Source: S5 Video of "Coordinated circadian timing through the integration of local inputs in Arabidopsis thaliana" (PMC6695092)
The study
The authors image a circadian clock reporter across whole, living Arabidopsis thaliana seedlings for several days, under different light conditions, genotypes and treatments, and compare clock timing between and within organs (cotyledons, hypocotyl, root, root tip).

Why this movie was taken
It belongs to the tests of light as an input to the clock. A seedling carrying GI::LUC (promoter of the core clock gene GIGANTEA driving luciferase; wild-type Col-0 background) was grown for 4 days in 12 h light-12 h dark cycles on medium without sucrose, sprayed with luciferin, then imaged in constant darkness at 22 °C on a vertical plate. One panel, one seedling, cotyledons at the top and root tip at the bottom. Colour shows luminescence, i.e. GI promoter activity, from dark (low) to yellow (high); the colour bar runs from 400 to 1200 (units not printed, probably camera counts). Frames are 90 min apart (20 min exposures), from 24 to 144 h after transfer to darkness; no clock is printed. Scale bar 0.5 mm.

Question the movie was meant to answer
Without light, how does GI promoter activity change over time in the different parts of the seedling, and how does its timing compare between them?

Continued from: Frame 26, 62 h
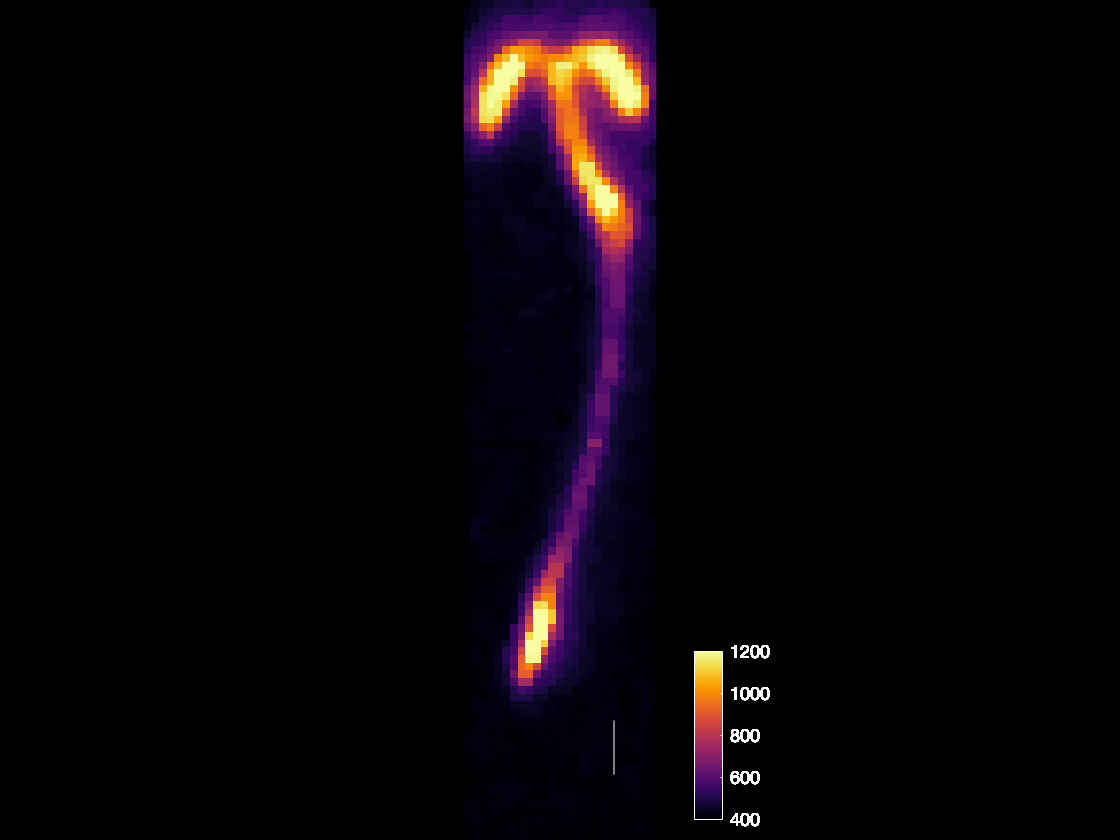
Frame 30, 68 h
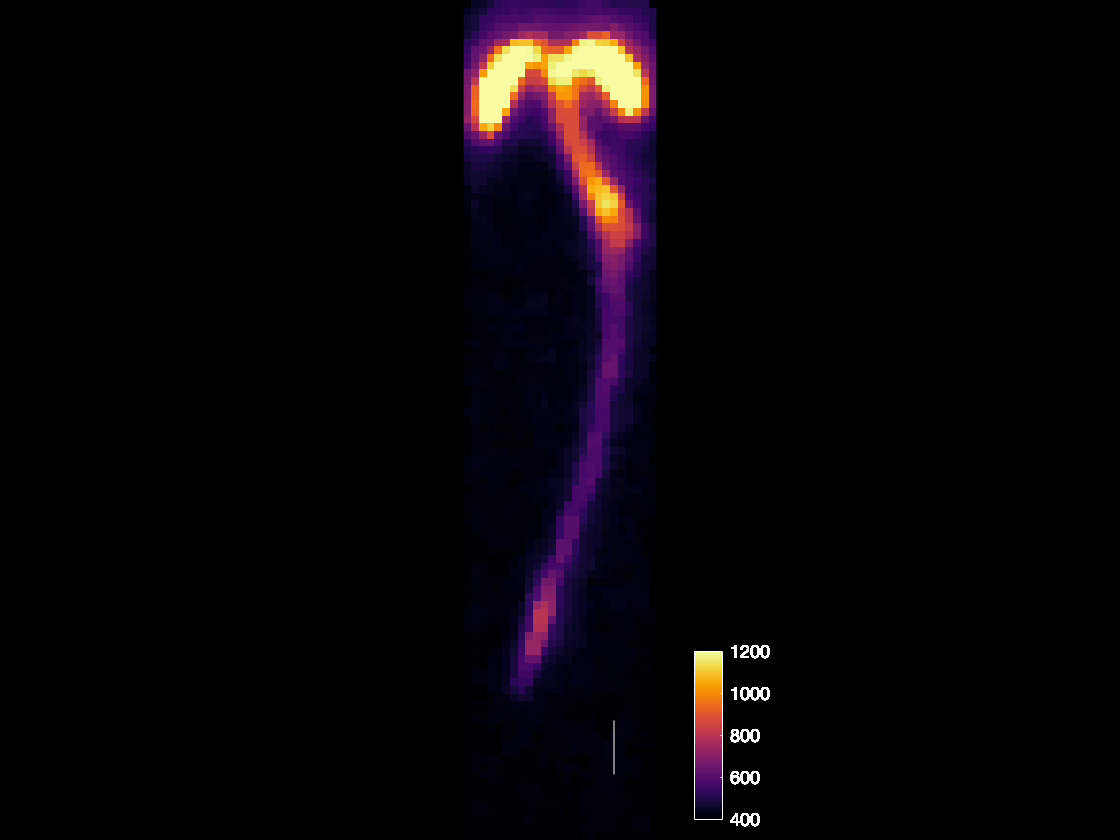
The seedling's organs are now in different phases of the same GI cycle: the root tip is far into its decline, the hypocotyl and older root have begun to fall, and the cotyledons are still rising. Root tip activity drops off scale-top by about 64 h, fast at first and then slower. Its most distal cells dim first, leaving the strongest remaining signal slightly shootward, as in a phase gradient led by the tip. Clipping lasted about 9 h, against roughly 13 h in the first cycle, so amplitude has probably weakened; the midpoints, about 25 h apart, suggest a near-daily tip rhythm.

The hypocotyl and its probable junction with the root fade from about 63 h, and so do the upper and middle root, whose weak peak at about 63 h comes some 26-28 h after their first. Off-scale activity meanwhile spreads into the cotyledon bases. The near-simultaneous shoot rise at 57 h thus concealed different peak times. If darkness began at dawn, the cotyledons are still gaining in late subjective night, supporting a slow clock there and a widening tip lead. Local oscillators drifting apart without light probably explain this better than a shared signal.

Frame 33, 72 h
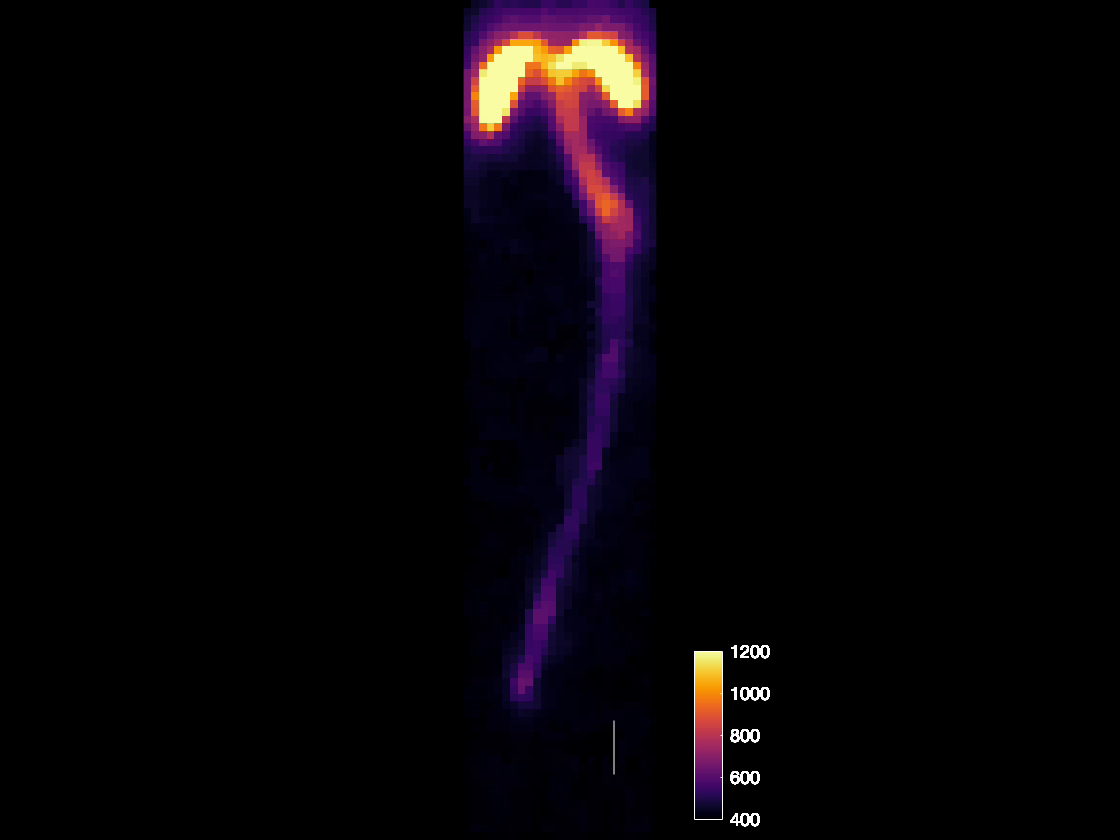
The root tip's clock is probably starting a third cycle of GI activation while the cotyledons are only now coming off their second peak. The most distal root cells bottom out near 69-70 h and brighten by 72 h, as tissue just behind them keeps fading. This repeats the tip-first pattern seen near 48 h, about a day earlier, although so far the new rise rests on one frame.

The hypocotyl and its probable junction with the root dim steadily, consistent with renewed repression of GI and decay of existing luciferase. Off-scale activity withdraws from the cotyledon bases, suggesting that the cotyledons are at or just past their peak, but the blades remain clipped.

At the tip's previous upturn, the cotyledons were almost entirely back on scale. Now they are still largely above it, and they also rose late in this cycle, so the tip's lead has probably widened. Unequal free-running periods, with a slower cotyledon clock, would explain this; greater amplitude alone would not delay the rise.

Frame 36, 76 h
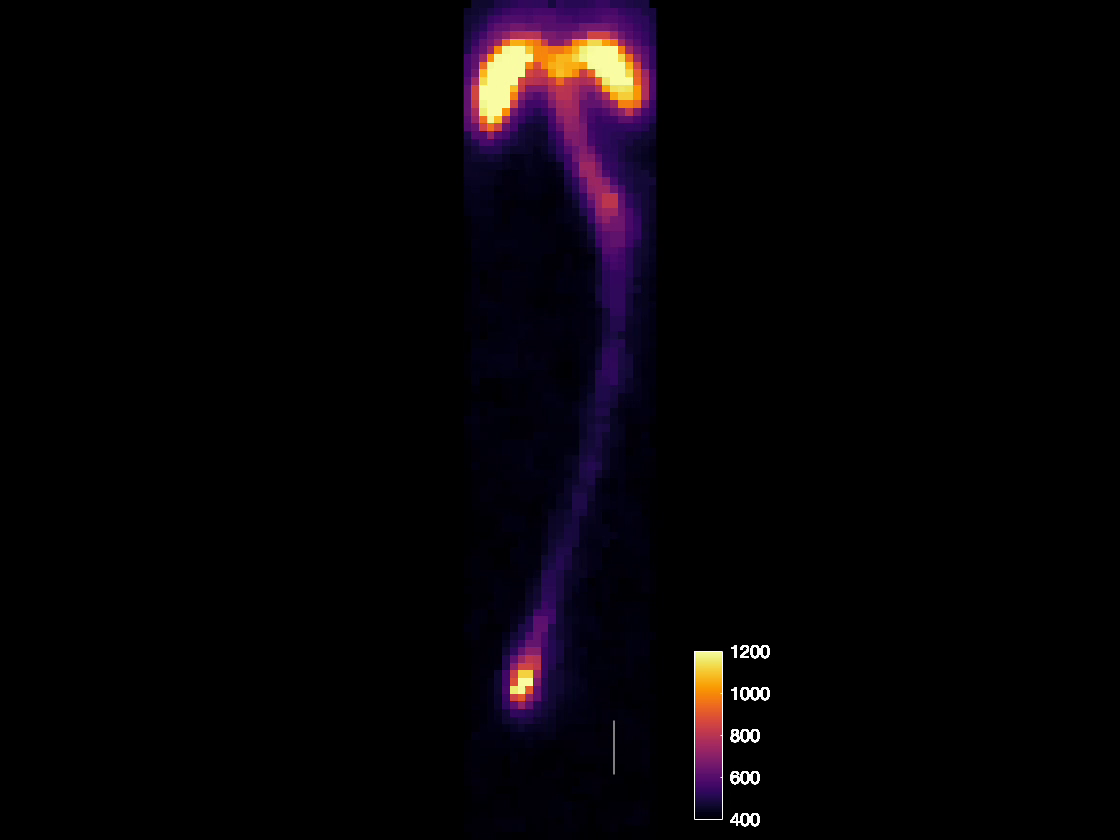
Root tip cells are now well into a third GI cycle, while shoot cells are winding down their second, so the two ends of the seedling run in opposite directions. The upturn at 72 h was real: luminescence in the tip climbs in every frame and reaches the top of the scale by 76 h. The tip's troughs, near 48 and 69-70 h, suggest a period of roughly 22 h, a little shorter than the clipped peaks implied.

Activation again starts at the very end of the root. Tissue just behind brightens from about 75 h, while root farther shootward keeps dimming. The tip barely advances, so cells are probably changing expression in place.

The hypocotyl and its probable junction with the root fade, and the cotyledon bases and one blade's tip lose activity, so the cotyledons are probably past their peak. When the tip last returned to this level, at about 54 h, they were near trough; now their blades are still clipped. Its lead has therefore widened, as expected if weakly coupled clocks have different free-running periods.

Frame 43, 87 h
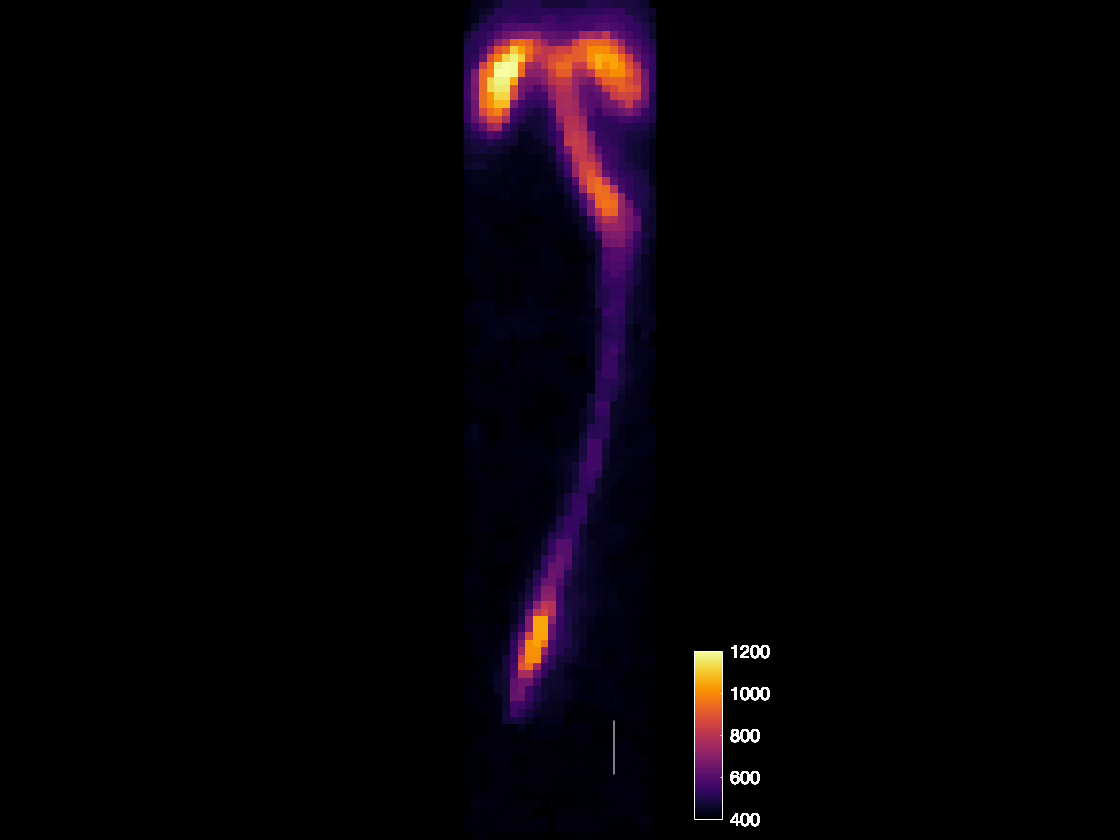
The root tip passes its third GI peak and the most active zone then moves shootward, so successive regions of young root are peaking in turn. The distal cells are strongest until about 81 h and clearly dimmer by 84 h. By 87 h the strongest activity lies about 0.5-0.6 mm behind its 76 h position, and root farther back has brightened. The tip itself hardly moves, so this is a travelling phase wave rather than displacement by growth; locally offset clocks or cell-to-cell coupling could both produce it.

The hypocotyl and its probable junction with the root reach a trough near 80 h and then start a third cycle. The upper and middle root turn up at the same time, so older root keeps the hypocotyl's time rather than that of its own tip. The cotyledons keep falling and bottom out only at about 86 h, so the shoot is itself out of phase. This hypocotyl trough follows the tip's by about 11 h, against about 4 h last cycle, which is unclipped evidence for a slower hypocotyl clock. The cotyledons' shallow fall may reflect cells losing synchrony.

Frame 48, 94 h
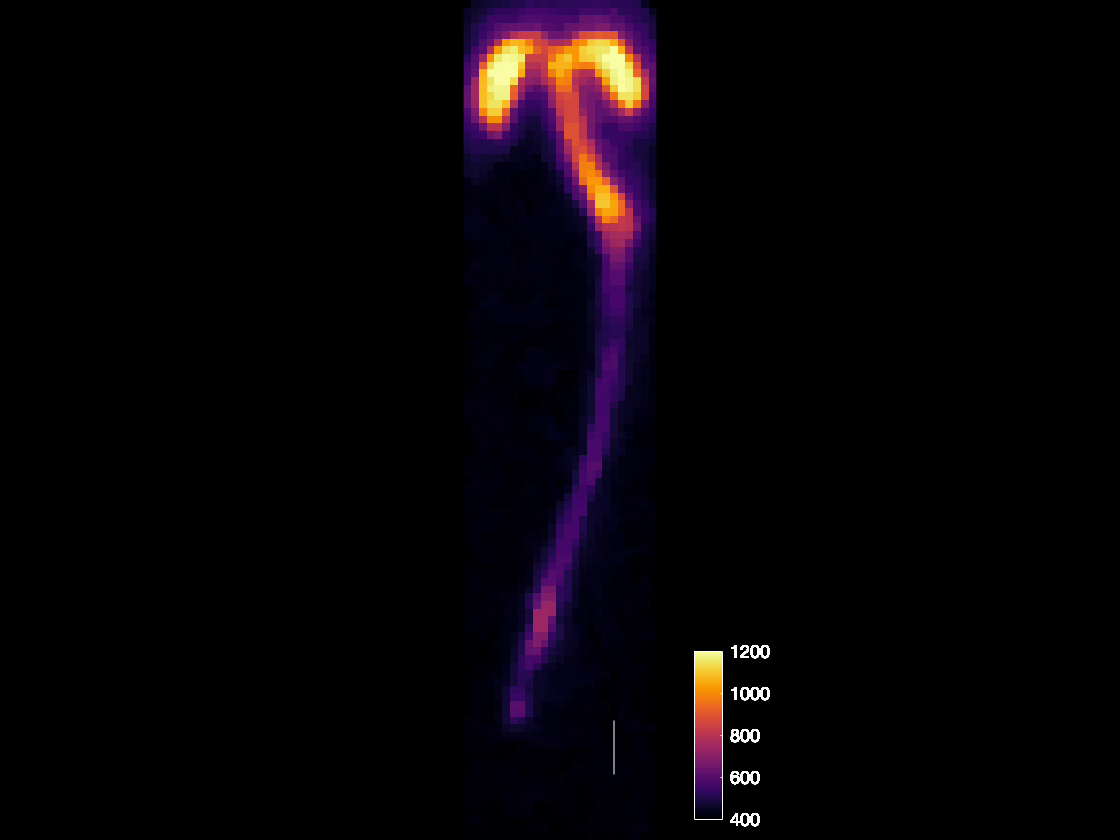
The root tip cells are probably starting a fourth GI cycle while the previous wave of activity is still dying out behind them. The distal cells reach a trough near 88-90 h and brighten weakly but steadily from 92 h. By 94 h, a dim gap separates them from the older active zone, which has faded and shifted slightly shootward. Neighbouring young tissues are therefore a large part of a cycle apart. Tip troughs near 46-47, 69 and 89-90 h give a period of about 21-22 h.

The cotyledons turn upward after about 86 h and both blades are clipped again by 94 h, so enough of their cells remain synchronised for a third cycle. Their troughs, near 53 and 86 h, are about 33 h apart, as expected of a slow or lengthening rhythm. The hypocotyl base and its probable junction with the root peak near 92 h, about 29 h after the previous peak, then dim while the cotyledons still climb. The upper and middle root peak within an hour or two of them, on a similar 29 h cycle but with shrinking amplitude. Without light, the organs are probably free-running at different speeds, with local phase links in the root.

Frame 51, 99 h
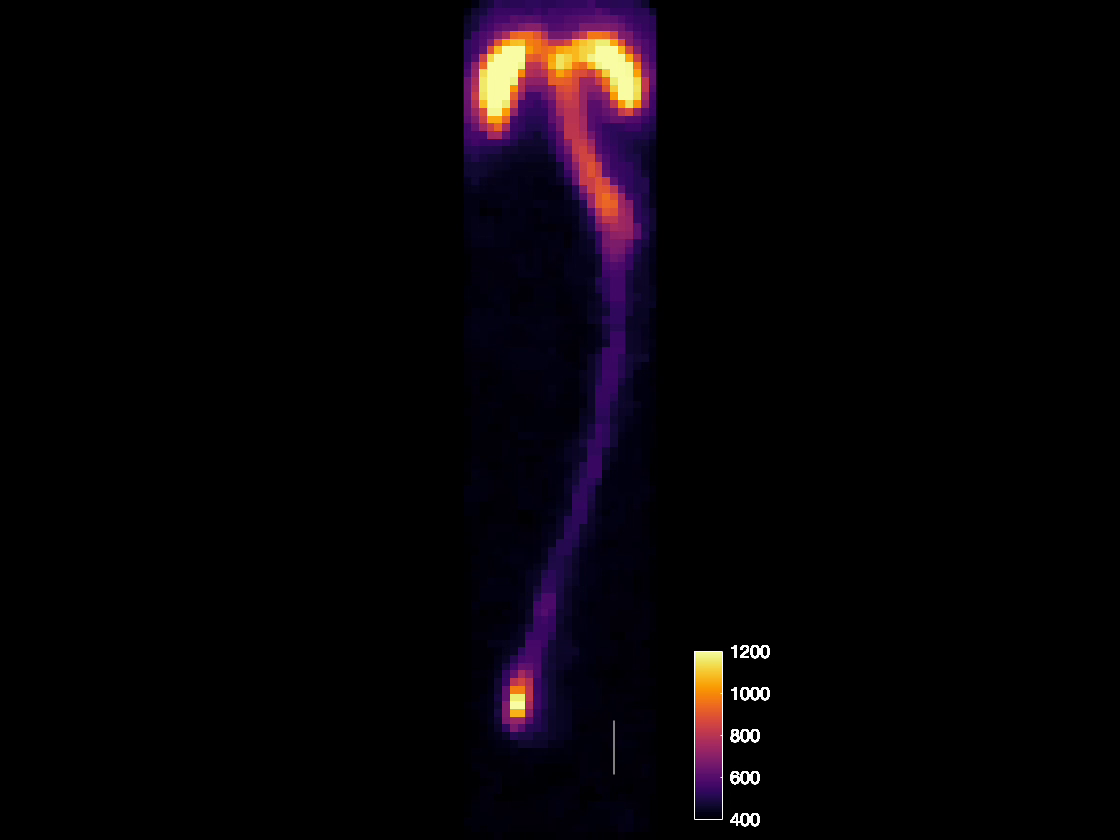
Root tip cells are now in the steep rise of a fourth GI cycle, confirming the weak upturn at 94 h. Reporter activity climbs in every frame and reaches the top of the scale by 99 h, so the sugar-starved tip still has enough energy and luciferin for a strong rhythm. Its last three rises to this level, near 54, 76 and 99 h, are 22-23 h apart, close to the 21-22 h given by its troughs.

Activation again begins at the very end and only reaches tissue just behind by 99 h. The previous wave's active zone fades nearly in place, as expected if its cells are repressing GI again and losing luciferase.

The cotyledons rise further while the hypocotyl and its probable junction with the root dim, so the shoot stays out of phase internally. Tip and cotyledons now rise together, but this is the tip's fourth cycle and the cotyledons' third: the faster tip has probably gained almost a full cycle rather than resynchronised.

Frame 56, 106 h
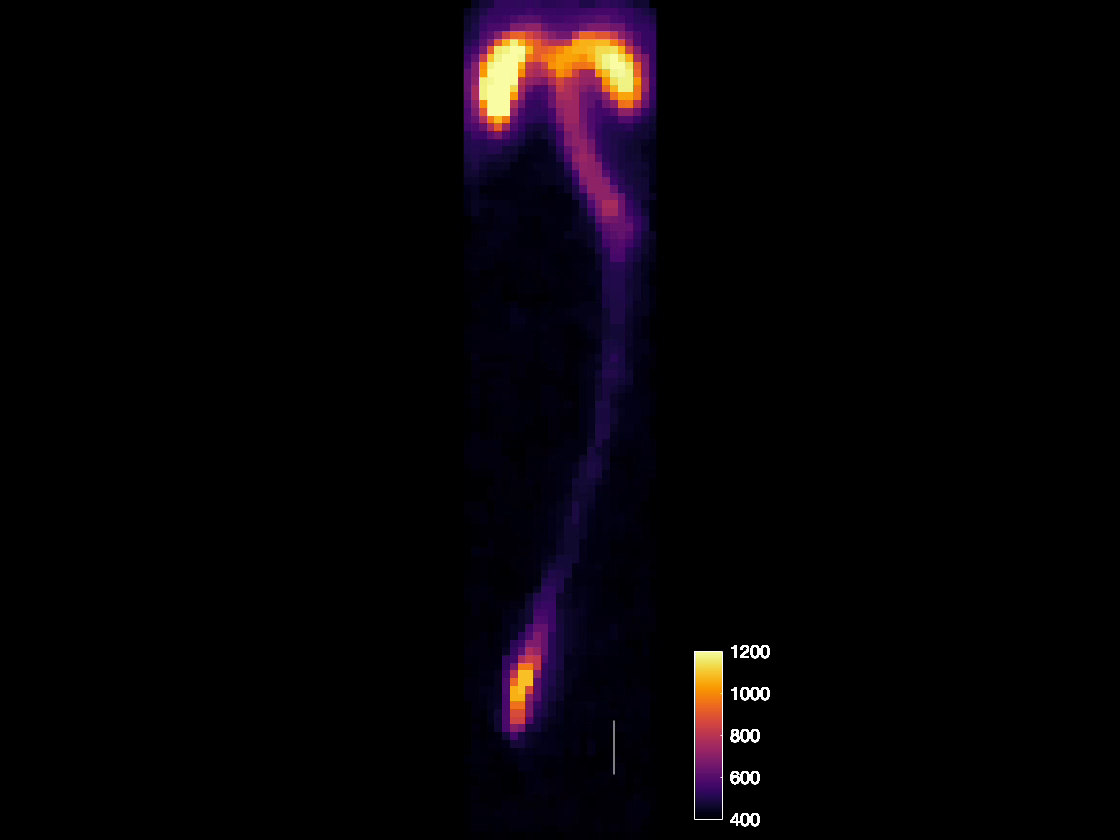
The root tip cells pass their fourth GI peak at about 102 h, and the wave again starts moving into younger tissue behind them. Off-scale activity lengthens shootward until about 104 h, then the distal cells dim first, while the tip stays in place. Clipping lasted only about 6 h, against 13 and 9 h in the first two cycles, so amplitude is probably shrinking, through energy loss, cells desynchronising or luciferin depletion. Timing holds: the clipped midpoints of cycles two and four are about 43 h apart, or some 22 h per cycle.

The cotyledons gain little after 100-102 h. One blade then retreats from the limit and the cotyledon junction dims, while the other blade stays clipped, through later phase or higher expression. Their third peak, about 30 h after the second, thus nearly coincides with the tip's fourth, supporting a lapped cycle rather than resynchronisation. The hypocotyl and its probable junction with the root keep fading, as expected after their peak near 92 h.

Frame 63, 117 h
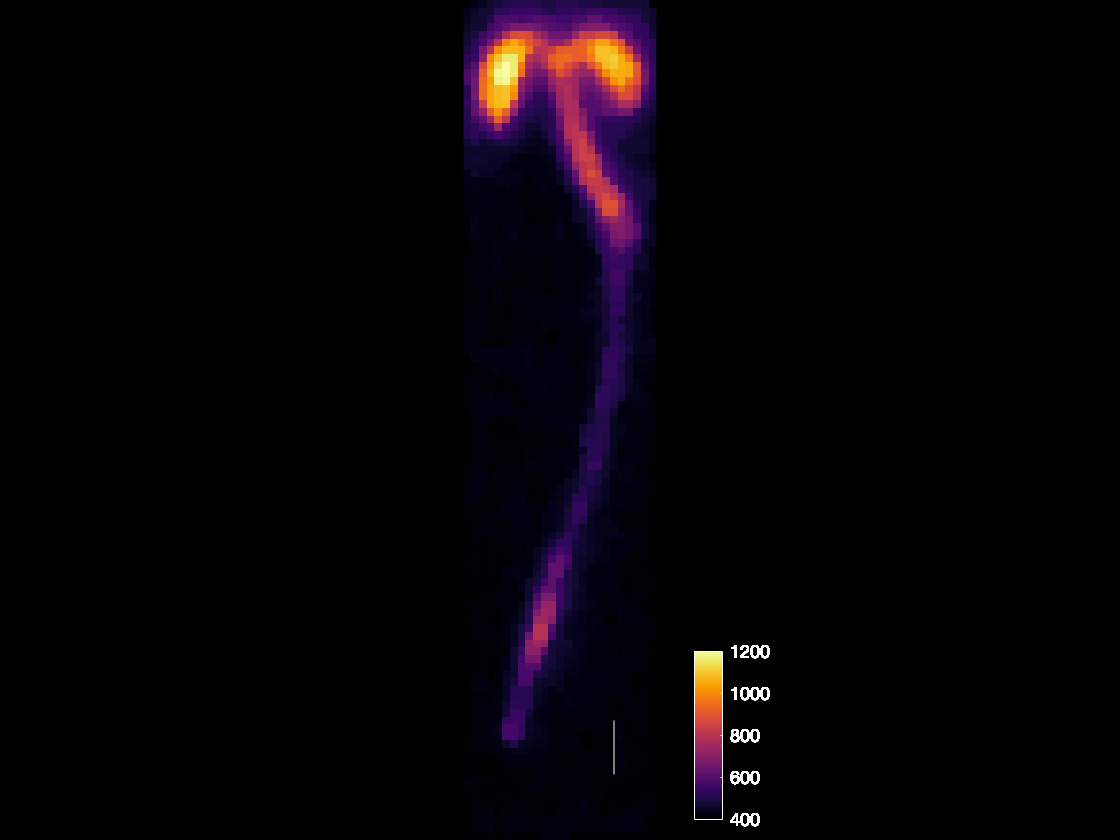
The young root is carrying its fourth wave of GI activity shootward, while the most distal cells are probably starting a fifth cycle. The active zone moves about 0.4-0.5 mm back from the tip, much as in the previous wave, and weakens as it goes, while root ahead of it brightens and the tip hardly advances. Distal cells reach a trough near 114 h and brighten slightly by 117 h. Tip troughs from 46-47 to 114 h average about 22 h apart, agreeing with the timing of the rises.

The hypocotyl and its probable junction with the root pass a trough near 110 h, then clearly turn GI on again, a fourth cycle. That is about 29 h after their trough near 80-81 h, so they still run slower than the tip. The upper and middle root follow the same course, with a trough near 108-110 h and a faint rise. Meanwhile the cotyledons come down from their third peak out of step with each other: one blade has levelled off at a shallow trough near 115 h, while the other is still falling at 117 h. The renewed hypocotyl rise argues against general luciferin or energy exhaustion.

